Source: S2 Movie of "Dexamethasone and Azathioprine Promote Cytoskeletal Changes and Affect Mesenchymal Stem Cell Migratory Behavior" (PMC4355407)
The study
The authors culture mesenchymal stem cells (MSCs) isolated from human term chorionic membrane with one of two drugs used against inflammatory bowel disease, azathioprine (AZA, 1 µM) or dexamethasone (10 µM), for 24 h or 7 days, and examine viability, nuclear and cell shape, actin, adhesions and migration.

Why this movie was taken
It is the AZA part of a set of short, fast time-lapse films of protrusion activity; control/vehicle and dexamethasone cells are in separate movies. After treatment the cells were detached and replated on fibronectin-coated (2 µg/ml) glass-bottomed dishes. Phase microscopy, 10x/0.3 objective, grey scale, no fluorescent marker. Two panels, one featured cell each: left, AZA for 24 h ("AZA 24H"); right, AZA for 7 days ("AZA 7D"). One frame every 10 s for 50 min (301 frames); the printed clock runs from 00:00:00 to 00:50:00 (h:min:s). No scale bar is visible in the first and last frames.

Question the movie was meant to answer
How do the cell membrane and its protrusions behave over 50 min in MSCs treated with AZA for 24 h or 7 days?

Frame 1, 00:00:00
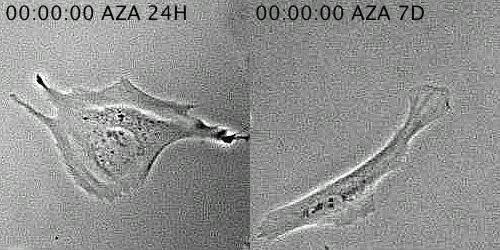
Two mesenchymal stem cells from human chorionic membrane are gripping fibronectin and holding themselves stretched between adhesion sites. In such cells, integrins bind fibronectin and couple it to actin: Rac-driven, Arp2/3-branched actin pushes thin lamellipodia forward, while Rho-driven myosin II contracts stress fibres and pulls the edge and tail in. The balance sets shape and migration. Azathioprine is a purine antimetabolite prodrug, and in T cells its metabolite 6-thio-GTP binds Rac1 and blocks its reactivation (PMC9500076), so protrusion is a plausible target here too; the movie tests how the edges behave, not Rac itself.

The 24 h cell is broadly spread, with a granular, organelle-rich centre around the nucleus and thin cytoplasm beyond. Smooth concave edges run between its pointed corners, as expected of contractile actin bundles strung between adhesions. One end tapers into a thick, phase-dark knot and a fine strand that leaves the field, probably a poorly spread or retracting process. The 7-day cell is elongated, its oval nucleus marked by dark nucleoli and followed by granules along its axis, with a thin fan at one end and a thin lamella along one flank, both candidate protrusion sites.

A single frame cannot show which edges are advancing, and one cell per treatment, without the control here, cannot attribute the shape difference to exposure time.

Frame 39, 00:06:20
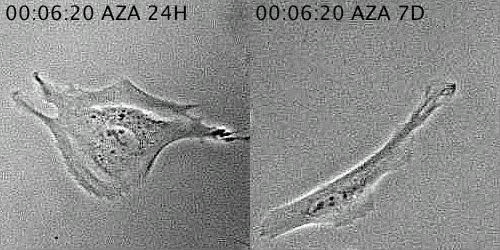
The 7-day cell is remodelling its leading process: over six minutes its broad fan collapses sideways into a narrow, forked tip, while the distal tip holds or creeps slightly outward. So this is not simple retraction. The membrane between stiff ribs, probably actin bundles, seems to be withdrawn while the distal adhesions hold. Phase-dark patches appear at different points along the fan's margin, as expected if poorly anchored lamellipodium lifts into ruffles and folds back. Meanwhile a thin sheet pushes out in the crook between neck and flank, its edge clearest at about 5:20 and fainter by 6:20. Protrusive activity therefore continues at a second site, so this cell can still build lamellae after a week in AZA; Rac activity is not measured.

The 24 h cell keeps most of its outline and concave edges, suggesting stable adhesions under steady tension, but one corner is already active: its dark spindle thins, a small outgrowth forms at its base, and the concave edge beside it begins to fill outward between 4:50 and 6:20. The dark knot at the other end loosens into thinner strands without the cell body shifting, favouring local flattening over tail retraction.

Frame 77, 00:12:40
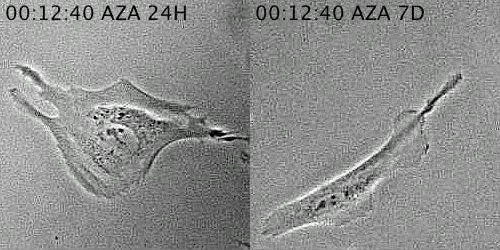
The 7-day cell is shifting its protrusive activity from the tip to the neck. Its forked tip closes into one dense rod whose end still edges outward, so distal adhesion probably persists while the membrane between the ribs is lost. The thin sheet in the crook advances along the neck; dark folds appear at its margin near 8:30, 10:30 and 12:40, with flatter edges between. That fits cycles in which Arp2/3-driven lamellipodium extends, fails to anchor, ruffles and is rebuilt. From about 10:30 a second small lamella emerges on the opposite side, flanking the rod's base by 12:40. The nucleus and rear creep toward the front by about 1-2% of the cell's length. A week in AZA has therefore not abolished lamella formation in this cell, though a partial Rac defect could still weaken anchorage.

The 24 h cell sends one corner process outward, lengthening and broadening it mostly between 8:30 and 10:30, while its neighbouring prong and most of the concave edges hold. Its dark knot persists, so the flattening I proposed has not continued. From about 10:30 a separate small process enters the field beside the tail, probably from a neighbouring cell or an unseen branch of this one.

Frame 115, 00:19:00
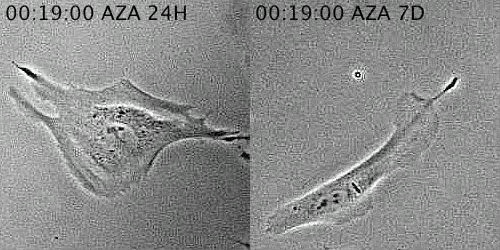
The 7-day cell is giving up its old tip while spreading around the neck behind it. The rod thins to a strand at its base, and its remaining cytoplasm gathers into a dense distal bulb. The end holds until about 16:50, then slips back slightly, so the outward creep I noted has stopped; the last adhesion is probably under tension and weakening. The two flanking lamellae persist and expand along the strand's base. Dark folds cross the newer one near 14:50, 15:50 and 19:00, with flatter margins between, supporting the extend-and-ruffle cycle. Part of the neck fades as it merges with these sheets, probably because it is flattening. The dark rod over the cell body at 19:00 is a drifting particle.

In the 24 h cell, one corner prong condenses into a dense spindle ending in a fine filament, suggesting lateral membrane loss around a persistent tip adhesion. The knot at the opposite end now draws out into thinner strands, reviving flattening or stretching as explanations, while most concave edges hold. The process that entered beside this tail spreads as a small forked sheet by 15:50 and then condenses into a dark knob with a fine filament, the same collapse into a knob that the corners show.

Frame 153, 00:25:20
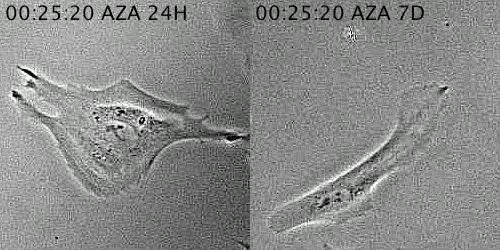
The 7-day cell is rebuilding a broad front while its old tip is pulled back into it. The two flanking lamellae advance along the strand until, by 24:20, they form one thin fan reaching almost to the bulb. Over the same minutes the dense distal bulb shortens to a small dark point and its outer end slides back steadily, by about 6% of the cell's starting length since 19:00. The meeting of fan and bulb is therefore partly advance of the sheet and partly retraction of the tip. The central strand fades inside the fan, supporting flattening of the neck. Bulb cytoplasm is probably being drawn back or spread into the new sheet as its distal adhesion slips or lets go. Actin-driven spreading clearly still works here, and the rear draws in slightly.

The 24 h cell shows small contractions at its corners. Its spindle-tipped prong shortens slightly, and the neighbouring prong condenses into a dark tip from 23:10, suggesting local membrane withdrawal or a loosening adhesion. A small fold appears between them. At the opposite end the separate strands gather into one compact knot by 22:10, weakening the flattening explanation, while most concave edges hold. The forked process beside the tail shrinks out of the field by 25:20.

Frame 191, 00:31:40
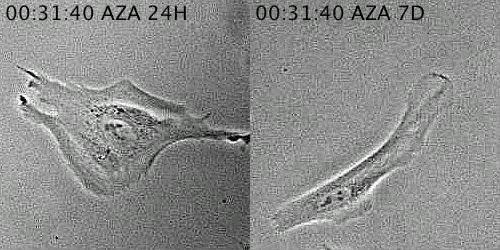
The 7-day cell completes its new front: the fan spreads past the retreating dark tip. That tip slides further back and loosens into the sheet by about 27:30, and by 28:30 membrane extends beyond it, supporting reuse of the bulb's cytoplasm in the new lamella. The front still lies short of the point the rod held at 16:30, so the cell has rebuilt its front without yet regaining the ground it lost. Dark folds then cross the front, and by 31:40 one lines its blunt rim, so the extend-and-ruffle cycle has moved from the neck back to the tip. The fan also narrows from one side as it advances, probably because lateral membrane is withdrawn while the front pushes on. The small flank lamella beside the cell body persists, while the rear and nucleus creep forward by about 1-2% of the cell's length.

The 24 h cell slowly retracts one corner: the dark-tipped prong shortens into a beaded stub, consistent with myosin-driven pulling on a weakening adhesion. The neighbouring spindle thins but its tip holds, so detachment is local, and the edge beside it continues to ease outward. The opposite knot stays compact, and the rest of the outline changes little.

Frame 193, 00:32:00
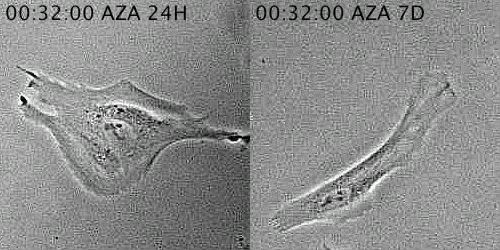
The 7-day cell is turning over its ruffles within seconds while the fan beneath them stays in place. The dark fold lining the front's blunt rim at 31:40 concentrates toward one corner at 31:50 and is reduced by 32:00 to a short dark mark there, set just behind a pale rim. Thin membrane lies just beyond that mark and may have advanced slightly. The fold therefore seems to travel along the margin as well as shrink; the cell probably lays most of the lifted edge back down or draws it rearward, while actin assembly continues locally at the corner. Loss of a fold is not loss of the protrusion, which fits the extend-and-ruffle cycle; the flank lamella, neck and rear show no change that stands out from the image flicker.

The 24 h cell shows no clear change: its corner stub, spindle tip, knot and concave edges all hold, so any retraction is too slow to resolve over 20 s.

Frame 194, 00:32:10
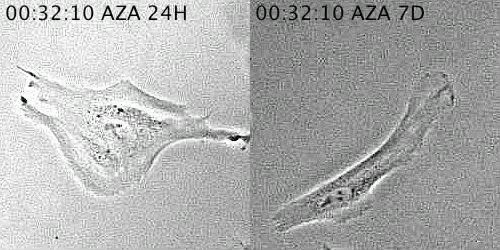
The 7-day cell appears to be folding its leading margin again at the corner where thin membrane had just pushed out. Ten seconds ago this cell had a short dark mark set slightly behind a pale rim; now the dark contrast lies along the outer side of that corner, with fainter specks on the blunt rim beside it. The newly extended membrane has probably lifted or thickened before adhesions could anchor it, restarting the extend-and-ruffle cycle after only a brief flat phase. Flicker is strong here, so a single frame makes this tentative. The fan, neck, flank lamella and far end keep their positions, so the turnover is confined to the margin.

The 24 h cell holds its shape: concave edges, spindle tip, corner stub and knot are all in place, indicating that adhesion and tension remain balanced. Its paler interior comes from a brightness jump across the whole panel, not from flattening.

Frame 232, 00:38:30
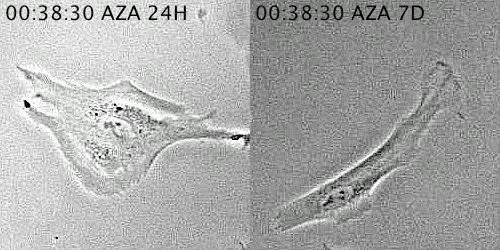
The 7-day cell keeps pushing its front outward while losing membrane on one side, so its fan becomes a narrower process. Folds line the rim at 33:10, flatten by 34:20, return as two dark points on a forked margin at 35:20, merge into one dark edge at 36:20 and fade by 37:30. At 38:30 a dark fold caps a tip lying slightly farther out. Net advance despite repeated ruffling suggests that some of each extension anchors. The side toward the neck's concave edge draws in smoothly, probably under contractile tension, while a faint sheet persists on the other side; the fine dark strand beside it at 38:30 is a particle drifting past. The nucleus and rear continue to creep forward by about 1% of the cell's length, so the body follows its front slowly.

The 24 h cell re-spreads one corner: its dark spindle broadens and thins as membrane fills beside it, mostly after 36:20, while its tip holds. Side membrane loss there was therefore reversible. The neighbouring dark-tipped stub creeps inward slightly, consistent with slow retraction; most concave edges hold.

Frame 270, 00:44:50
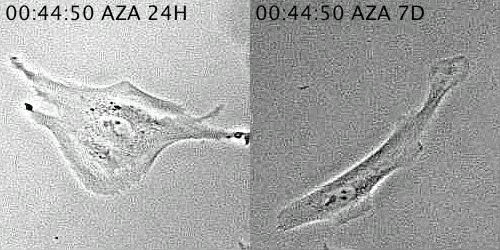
The 7-day cell turns its narrowed front back into a blunt, thin pad that pushes farther out, while the neck behind it is drawn into a narrow, denser strand. Dark folds shift across the rim from corner to corner between 39:30 and 41:40, form an arc at 42:40, and give way to a flat margin by 44:50. The very dark bar at 43:50 is probably a tall ruffle, because its dark material stays on the pad and moves rearward over the next 30 s instead of drifting away. By about 42:40 the front reaches the point the old tip held before it retracted, and by 44:50 it lies beyond it, so the lost ground is now regained. Continued net advance suggests that new adhesions hold some of each extension, while contraction probably pulls in the neck's sides. A small dark fold at the crook, visible for several frames around 44:50, indicates renewed ruffling there. The nucleus and rear keep creeping forward.

The 24 h cell also extends: the former spindle corner lengthens, then condenses into a dark, beaded process from 42:40, so the re-spreading was short-lived. A thin prong beside the tail lengthens too. The dark stub slips slightly inward, while most concave edges hold.

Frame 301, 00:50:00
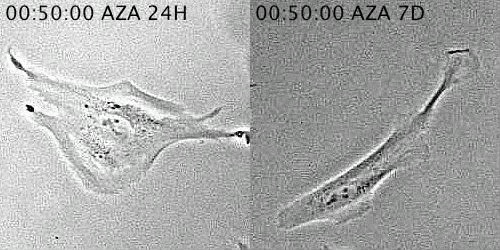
The 7-day cell repeats its earlier cycle: it narrows the neck behind the front while spreading new membrane at the base. From about 46:30 the neck condenses into a dense rod, probably as contraction draws in its sides, while the thin pad beyond it edges outward. Its rim carries a folded arc at 46:30-47:20, flattens by 48:20, and carries a dark arc at 48:40 that breaks into smaller folds by 49:10, so extension and ruffling continue. The straight bar at 50:00 lies along the rim like that arc and is probably a tall ruffle, although a similar rod that drifts past the cell at 46:10-46:30 leaves a particle possible. In the crook, a faint sheet bulges out by 49:10, supporting renewed protrusion there. The body follows its front: since 0:00 the nucleus has moved forward by about 7% of the starting cell length and the rear by about 9%, while the front has advanced roughly twice as far, so the cell has migrated and lengthened.

The 24 h cell draws its corner process into a spindle with a fine, lengthening tip, while the dark stub and most concave edges hold. Its nucleus has also shifted, by about 5% of the visible cell length since 0:00, toward the edge beside that lengthening corner. Both cells remain protrusive, but without the control film this cannot show whether AZA weakened them.

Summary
Mesenchymal stem cells on fibronectin extend thin membrane, probably by actin assembly, while adhesions and contractile tension decide what stays. The 7-day AZA cell collapsed its fan into a forked tip by 6:20 and a strand with a dense bulb by 19:00. The bulb then slid back by about a tenth of the cell's length (16:30 to 28:10) while lamellae flanking the strand grew forward, forming a fan by 24:20 that enclosed the retreating tip by 28:30. Its edge repeatedly folded and flattened as it advanced, passing the old tip's farthest position between 42:40 and 44:50; by 50:00 the neck had condensed again behind a thin pad, with new membrane in the crook. The rear and nucleus crept forward throughout, by about 9% and 7% of the starting cell length, and the front by roughly twice as much. The cell therefore migrates slowly while lengthening.

The 24 h cell stayed spread with mostly stable concave edges. One corner process lengthened, condensed and partly re-spread, and the edge beside it eased outward; its neighbour shortened from about 23:10, and a prong near the tail lengthened. Its nucleus shifted by about 5% of the visible cell length toward the edge beside the lengthening corner.

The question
Partly answered. Both cells remain protrusive. The 24 h cell confines most change to narrow corner processes (0:00, 19:00, 38:30, 50:00), while most of its edge is stable. The 7-day cell rebuilds a broad lamella behind and around its retracting tip (19:00 to 31:40), advances it further by 50:00, and ruffles within tens of seconds (31:40 to 32:10). Thus, lamella formation is not abolished after a week in AZA; fibroblasts lacking Rac make no lamellipodia (PMC3817791), so complete Rac loss is unlikely in this cell. In the companion control film, one untreated and one vehicle-treated cell are broader and carry dark folds along much of their margin, whereas these AZA cells fold mainly at narrow tips and small side lamellae. That contrast would fit more restricted protrusion, but with so few cells it may reflect cell-to-cell variation, and neither Rac nor adhesions are labelled.

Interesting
1. The 7-day cell condensed its neck twice (by 19:00 and 50:00), with re-spreading between. This could be alternating contraction and protrusion, perhaps Rho–Rac antagonism. The shape change is clear; a true rhythm is uncertain from two episodes. Film for hours with Rac and RhoA FRET sensors, with and without ROCK inhibition.

2. The 7-day cell pulled its dense bulb back into a lamella growing the other way (16:30 to 28:30), then took some 15 minutes to regain that ground. The slipping tip adhesion may release tension that lets the neck spread, and collapsed cytoplasm may be reused. The opposing movements are clear; the mechanism is a guess. Image fluorescent paxillin by TIRF, with a membrane label and photoactivated cytoplasmic tracer.

3. Neighbouring corners of the 24 h cell had opposite fates: one extended beyond its starting position while the other shortened (0:00, 31:40, 50:00). They may compete for tension or actin, or simply differ in adhesion strength. The opposing movement is clear, coupling is weakly supported. Use traction microscopy while laser-cutting one prong, comparing control and AZA cells.

